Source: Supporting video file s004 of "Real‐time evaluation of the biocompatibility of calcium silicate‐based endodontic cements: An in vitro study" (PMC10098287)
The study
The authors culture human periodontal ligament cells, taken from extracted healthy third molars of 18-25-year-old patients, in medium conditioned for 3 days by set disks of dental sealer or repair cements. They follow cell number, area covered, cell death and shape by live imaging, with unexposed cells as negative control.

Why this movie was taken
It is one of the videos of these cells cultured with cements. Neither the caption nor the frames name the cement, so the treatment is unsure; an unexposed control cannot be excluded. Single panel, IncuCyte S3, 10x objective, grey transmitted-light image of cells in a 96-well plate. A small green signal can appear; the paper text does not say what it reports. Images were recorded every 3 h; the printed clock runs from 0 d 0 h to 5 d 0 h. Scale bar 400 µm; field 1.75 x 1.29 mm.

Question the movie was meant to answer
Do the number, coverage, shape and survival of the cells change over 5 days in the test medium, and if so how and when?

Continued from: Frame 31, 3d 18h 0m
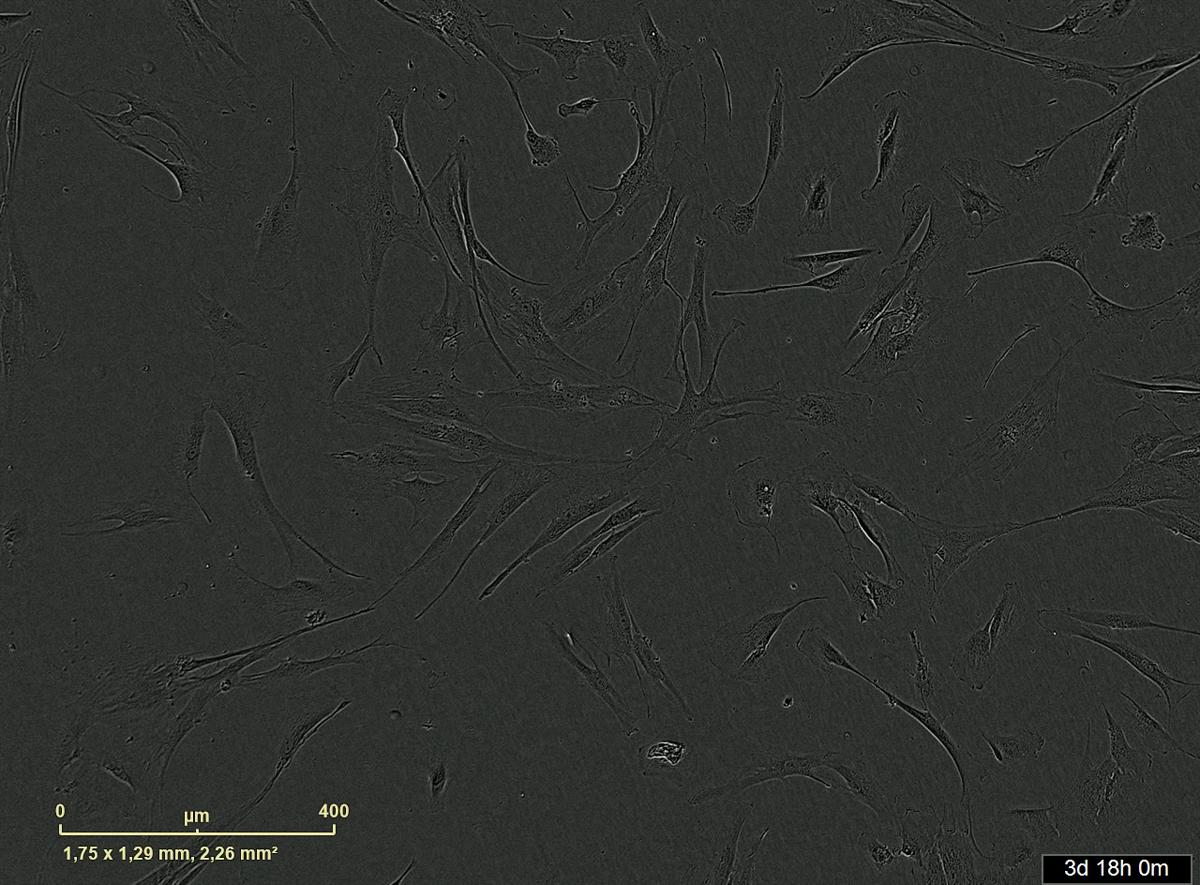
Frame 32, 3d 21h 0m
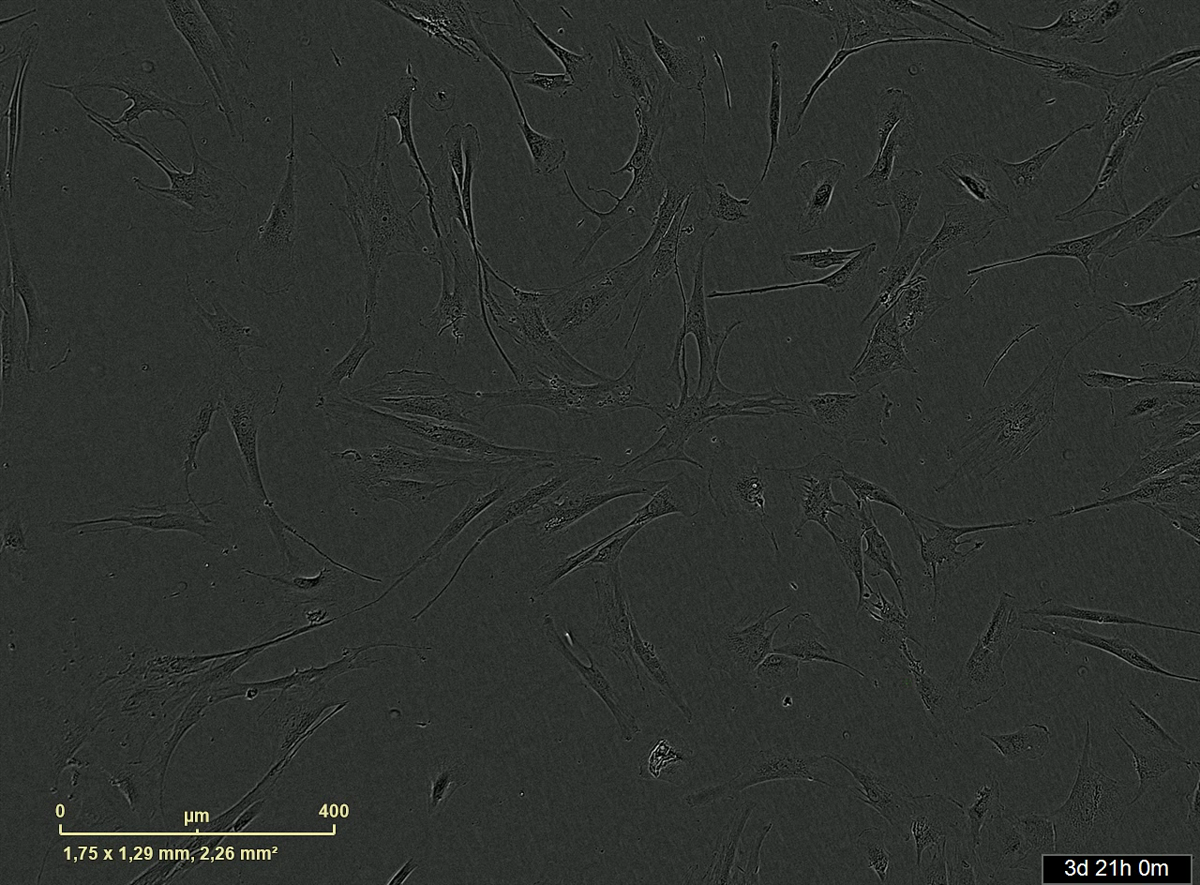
The cells are again breaking tensed links and regrouping, so adhesion turnover and contractility continue with no drift toward a cohesive sheet. The bridge to the group at the far edge has parted, leaving two tapered ends about 40 µm apart. The flat cell that held it is denser with concave margins, as expected when actomyosin draws in a cell still pinned at its corners.

Below, the long two-cell strand has come apart. Two flat cells now lie where there was one curved spindle; with the strand's upper cell missing nearby, its arrival explains this more simply than division.

The ruffled, compact cell near the edge is gone. A spread spindle there now touches the tailed cell, which has dropped its other neighbour. If it is the same cell, contraction fits better than injury.

The leading spindle in the bundle below the arc pulls in its rear by roughly another 100 µm. The rough clump persists. Covered area, near 31% of the field, is well over twice that at the start, but the gain comes without confluence.

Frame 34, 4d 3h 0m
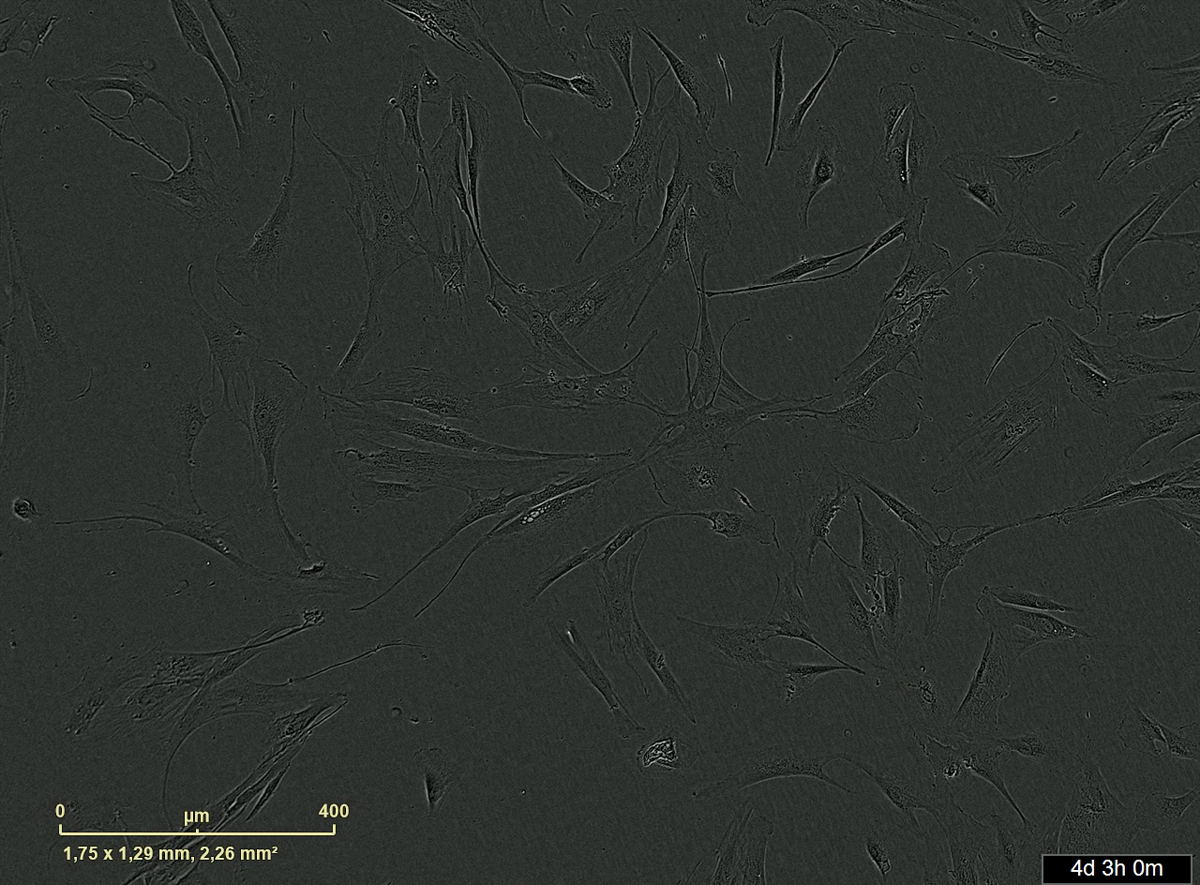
The cells are still migrating by pulling themselves along anchored processes, and more of them now converge on the central branched cell. Near the top, a compact cell first stretches to meet its curved neighbour. By 4d 3h its body lies beside that neighbour and its long upper process has let go, leaving a shorter one above, as expected when rear adhesions fail under actomyosin tension. The neighbour meanwhile spreads into a broad lamella. Below the centre, another body advances roughly 90 µm while an arched tail still holds.

The fan's spindle tips reach the branched cell, so the stream has regained a link, probably by contact guidance.

One stream spindle now holds a cluster of refractile granules, clear from 4d 0h; lipid droplets, vacuoles or engulfed material are possible, and stress cannot be excluded. A cell at the sparse edge has rounded and stays round for two frames, from mitosis or weakening attachment. The rough clump persists, and there is no spreading death. Coverage holds near 32% of the field, well over twice the starting value.

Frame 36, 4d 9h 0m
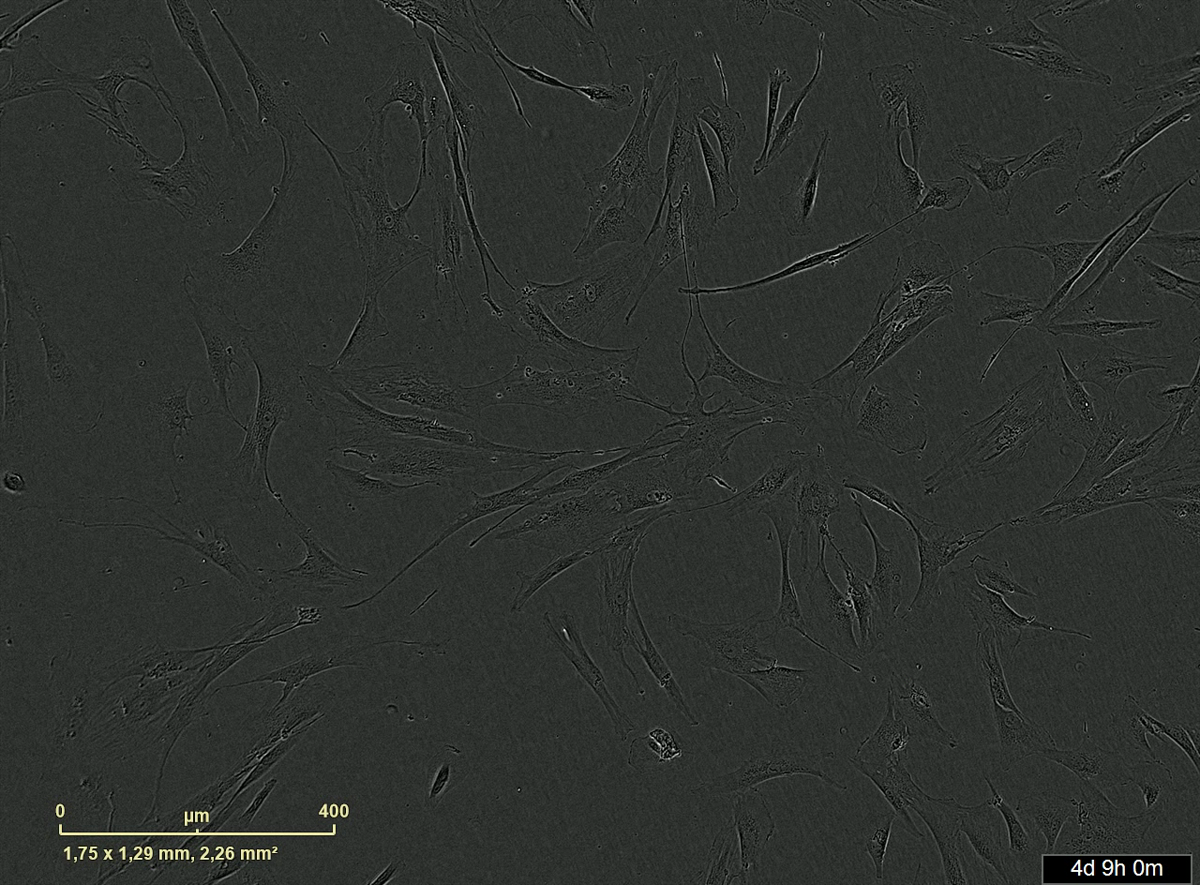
The cells are re-spreading and redistributing traction around the central branched cell, so polarity and adhesion turnover still work on day five. The upright spindle above it becomes triangular by 4d 6h. By 4d 9h its body has moved aside behind a broad lamella, while a thin tail stays anchored above. The branched cell's long side process loses its link to the neighbouring group between 6 and 9 h, as expected when a tensed contact fails. Nearby, a compact, tailed cell spreads a thin skirt, then narrows into a spindle, and below the branched cell the body that had an arched tail is separate by 6 h and flattens.

The refractile granules shrink to one or two by 4d 6h and are then no longer evident in a flatter cell, which argues against progressive degeneration, though their identity remains unknown.

The round edge cell stays round and shifts roughly 30 µm, now too long for ordinary mitosis; poor attachment or early injury is likelier, though it carries none of the fluorescent signal. A fluorescent spot appears elsewhere at the field edge at 4d 6h only. These events are isolated, and coverage holds at about a third of the field.

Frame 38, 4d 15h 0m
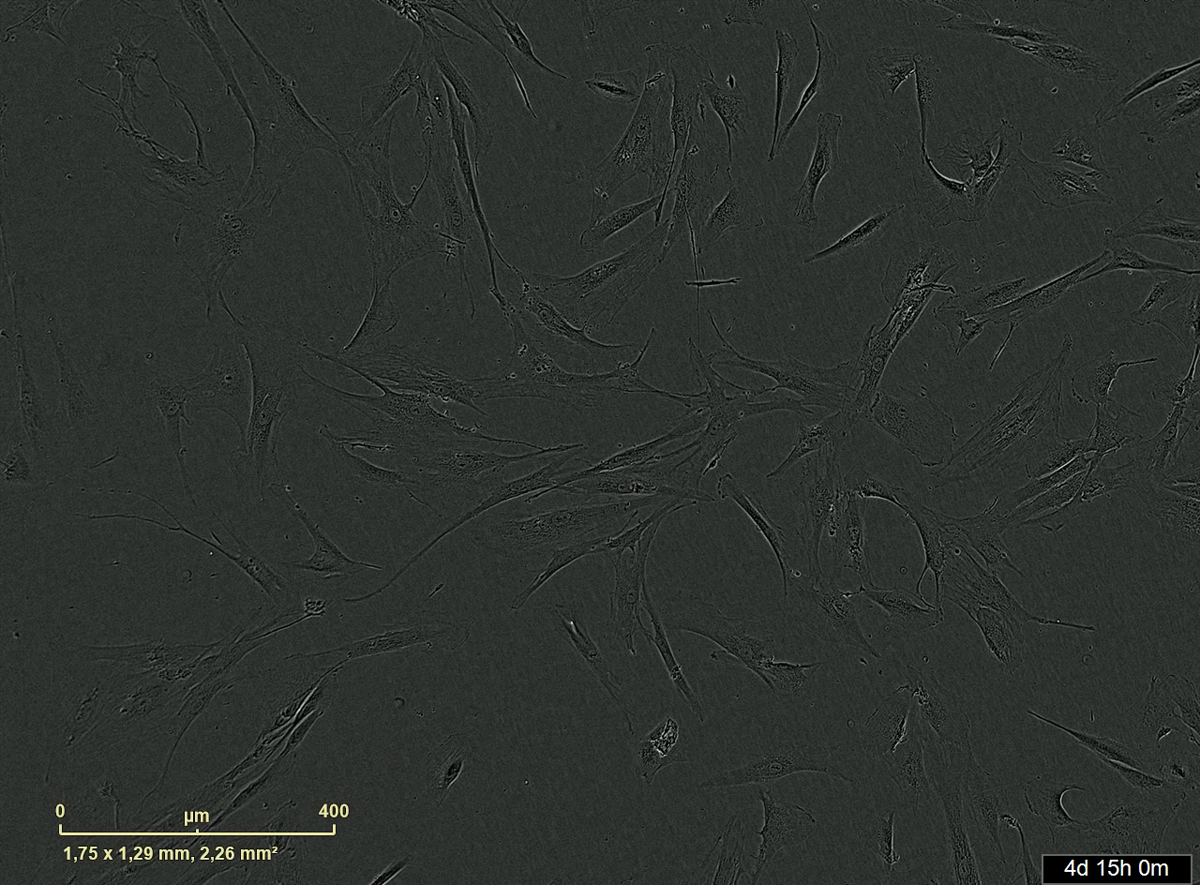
The cells are still breaking old tensed links and re-spreading, so adhesion turnover continues into the second half of day five. The long straight spindle of the once-touching pair, about 340 µm from tip to tip, has let go of the cells at its upper end and come apart by 4d 12h. One compact spindle of roughly 140 µm remains, with a thin piece of about 70 µm lying at its former far tip. Actomyosin recoil of the body probably tore off an end that stayed adherent; a separate small cell is possible.

The compact cell it touched opens a broad lamella by 12 h, then draws in around a dense, ruffled centre by 15 h, from contraction or early injury. The crossed spindles nearby slide into an end-to-end strand.

At the sparse edge, a small flat, triangular cell now lies where the round cell was. If it is the same cell, it re-attached, so its long rounding was reversible. The rough clump again sits against flatter cell material. Coverage shows no clear change, staying near a third of the field.

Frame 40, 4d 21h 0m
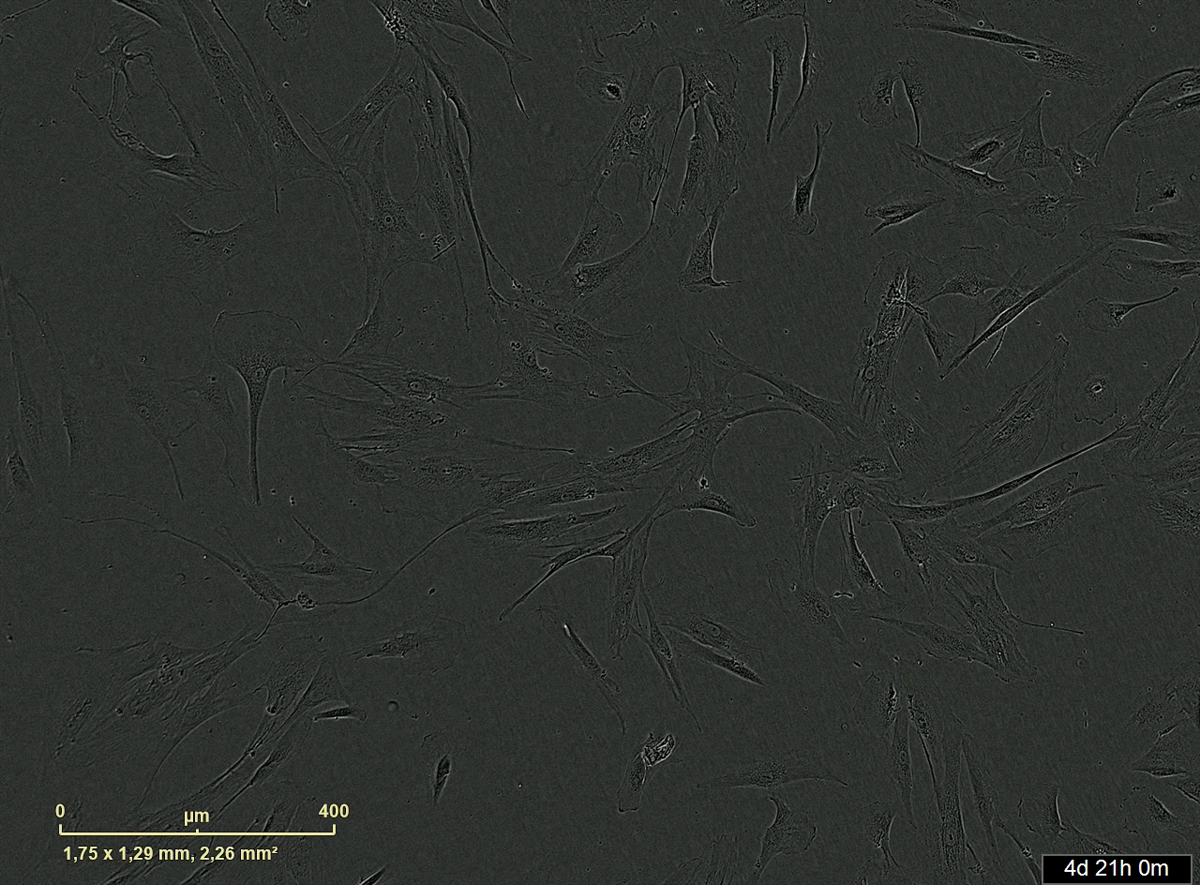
The cells are switching again between contracted spindles and broad polarised forms, so Rac-type protrusion and rear anchoring probably still work late on day five. One spindle on the sparser side, still narrow at 4d 18h, has by 4d 21h opened an arched lamella about 150 µm wide over a stretched tail, the usual shape of a fibroblast pulling on its rear adhesions.

The dense, ruffled cell has apparently flattened beside a triangular neighbour, making contraction likelier than injury. The compact spindle left from the straight pair has forked and broadened, while its thin piece, immobile throughout, is now met by a cell advancing from above. Recycling of that piece remains a guess.

The arc has opened, and a strand of roughly 390 µm, probably several cells, has formed beside it. The stream's long process now reaches the tailed cell.

The rough clump sits against a flat cell. A few cells now show dense centres within thin skirts, but there is no spreading death, and coverage remains about a third of the field.

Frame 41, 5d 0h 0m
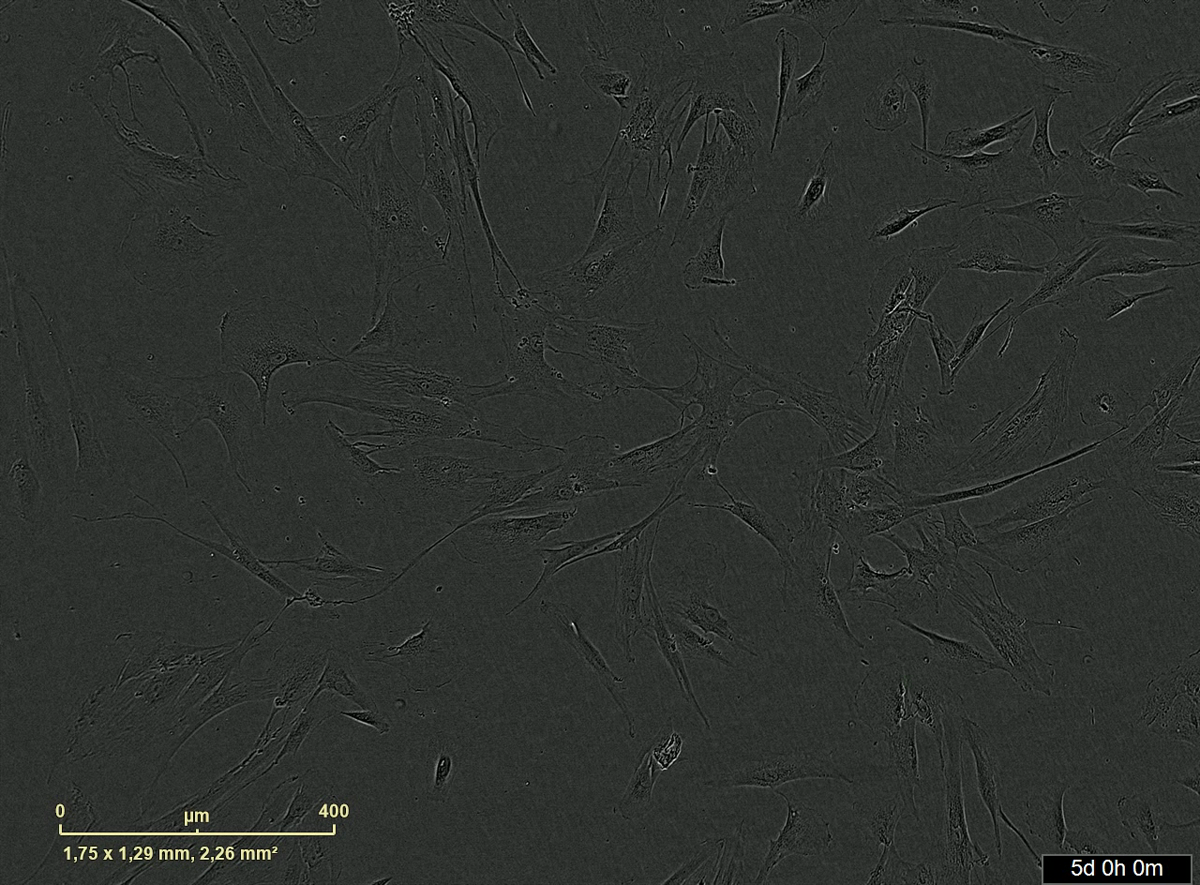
The cells end the five days still converting tension into movement. The arched cell on the sparser side has released its stretched tail: the rear, over 150 µm long before, is roughly 110 µm shorter, and the body is now triangular, as expected when actomyosin pulls on a failing rear adhesion. A strand of about 300 µm on the denser side has parted into two spindles, so it was probably two cells end to end; the lower one now meets its triangular neighbour in a V. Nearby, a long tailed cell has drawn in around a dense centre within a faint skirt, from contraction, mitotic rounding or early injury, which this last frame cannot separate.

The long strand beside the former arc holds, and the rough clump persists beside a flat cell. Overall, this medium permitted adhesion, spreading, migration and some division without spreading death. Covered area rose from about 13% to 34% of the field, roughly 2.5-fold, yet stayed far from confluence. Without a matched control, slow primary growth from a sparse start and restrained growth cannot be separated.

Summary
Human periodontal ligament cells grip the substrate through adhesions, extend actin-driven lamellae, pull their bodies forward with actomyosin and release their rears. These mechanisms are known from other work; the movie shows their outcome in shape and movement. At 0 d the cells are sparse, mostly attached spindles, with a compact minority. Several of these flatten by 9 h, so much early rounding was reversible. By 1 d they form a stream, which then repeatedly splits and rejoins. One division is well supported at 2 d 0–6 h, with probable ones at 6 h and 18–21 h. From 2 d 15 h, groups link across tensed arcs and long strands, which part and re-form. By 3 d 21 h many cells converge on a branched central cell, and this network persists, remodelled, at 5 d.

Growth is slow but steady. Covered area rises from about 13% of the field at 0 d to 17% at 1 d, 24% at 2 d 12 h, 32% at 4 d and 34% at 5 d. Division, spreading and immigration could all contribute.

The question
The movie answers this partly. Coverage rises about 2.5-fold and cells become more numerous, by a factor that overlapping cells make uncertain; the field also shifts about 110 µm between 12 and 15 h. The cells remain below confluence. Shape changes continually, from isolated spindles at 0 d toward broader, linked cells at 3 d 21 h and 5 d, without lasting population-wide retraction. Survival appears good: rounding is scattered and often reverses, and no more than one fluorescent object is visible at any time. The signal's meaning is unstated, but in two companion movies of the study it comes to mark around 100 bodies, mostly round and immobile, as coverage falls, so it probably reports death there. A third companion movie, with few such bodies, starts about twice as dense and grows about twofold. This culture behaves like that one, not like the dying two. Without the cement's name or a matched control, the movie cannot show whether the medium slowed growth, helped it or had no effect.

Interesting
Compact or rounded cells often seem to re-spread, as at 3–9 h, 3 d 6–9 h and 4 d 9–15 h. Single-time shape scoring could therefore overestimate toxicity. I am fairly confident that rounding can reverse, less so about individual identities. Imaging every 5–10 minutes with nuclear, caspase and membrane-integrity reporters would separate contraction, mitosis and death.

Several cells shed their tails instead of retracting them. Nearly 200 µm of one tail stands alone by 1 d 15 h and is still in place at 3 d 3 h; others are left at 2 d 21 h and 4 d 12 h. Migrating fibroblasts are known to leave membrane tracks that last for days and guide cancer cells (PMC10431708); whether these guide later ligament cells is a guess. Membrane and integrin labels would test it.

A branched central cell becomes a meeting point for surrounding cells by 3 d 21 h and still is at 5 d. It might organise neighbours through traction or deposited matrix, or merely occupy a crowded spot. The convergence is clear, its cause speculative. Traction-force microscopy and laser ablation would test this.

A rough clump is carried some 170 µm between 1 d 0 h and 1 d 21 h, then stays within about 50 µm, nearly always with cell material beside it. It may be debris that cells drag or engulf, or a poorly spread living cell. Confidence in its persistence is high, in its identity low. Nuclear and viability dyes, with pH-sensitive labelling of the clump, would test this.

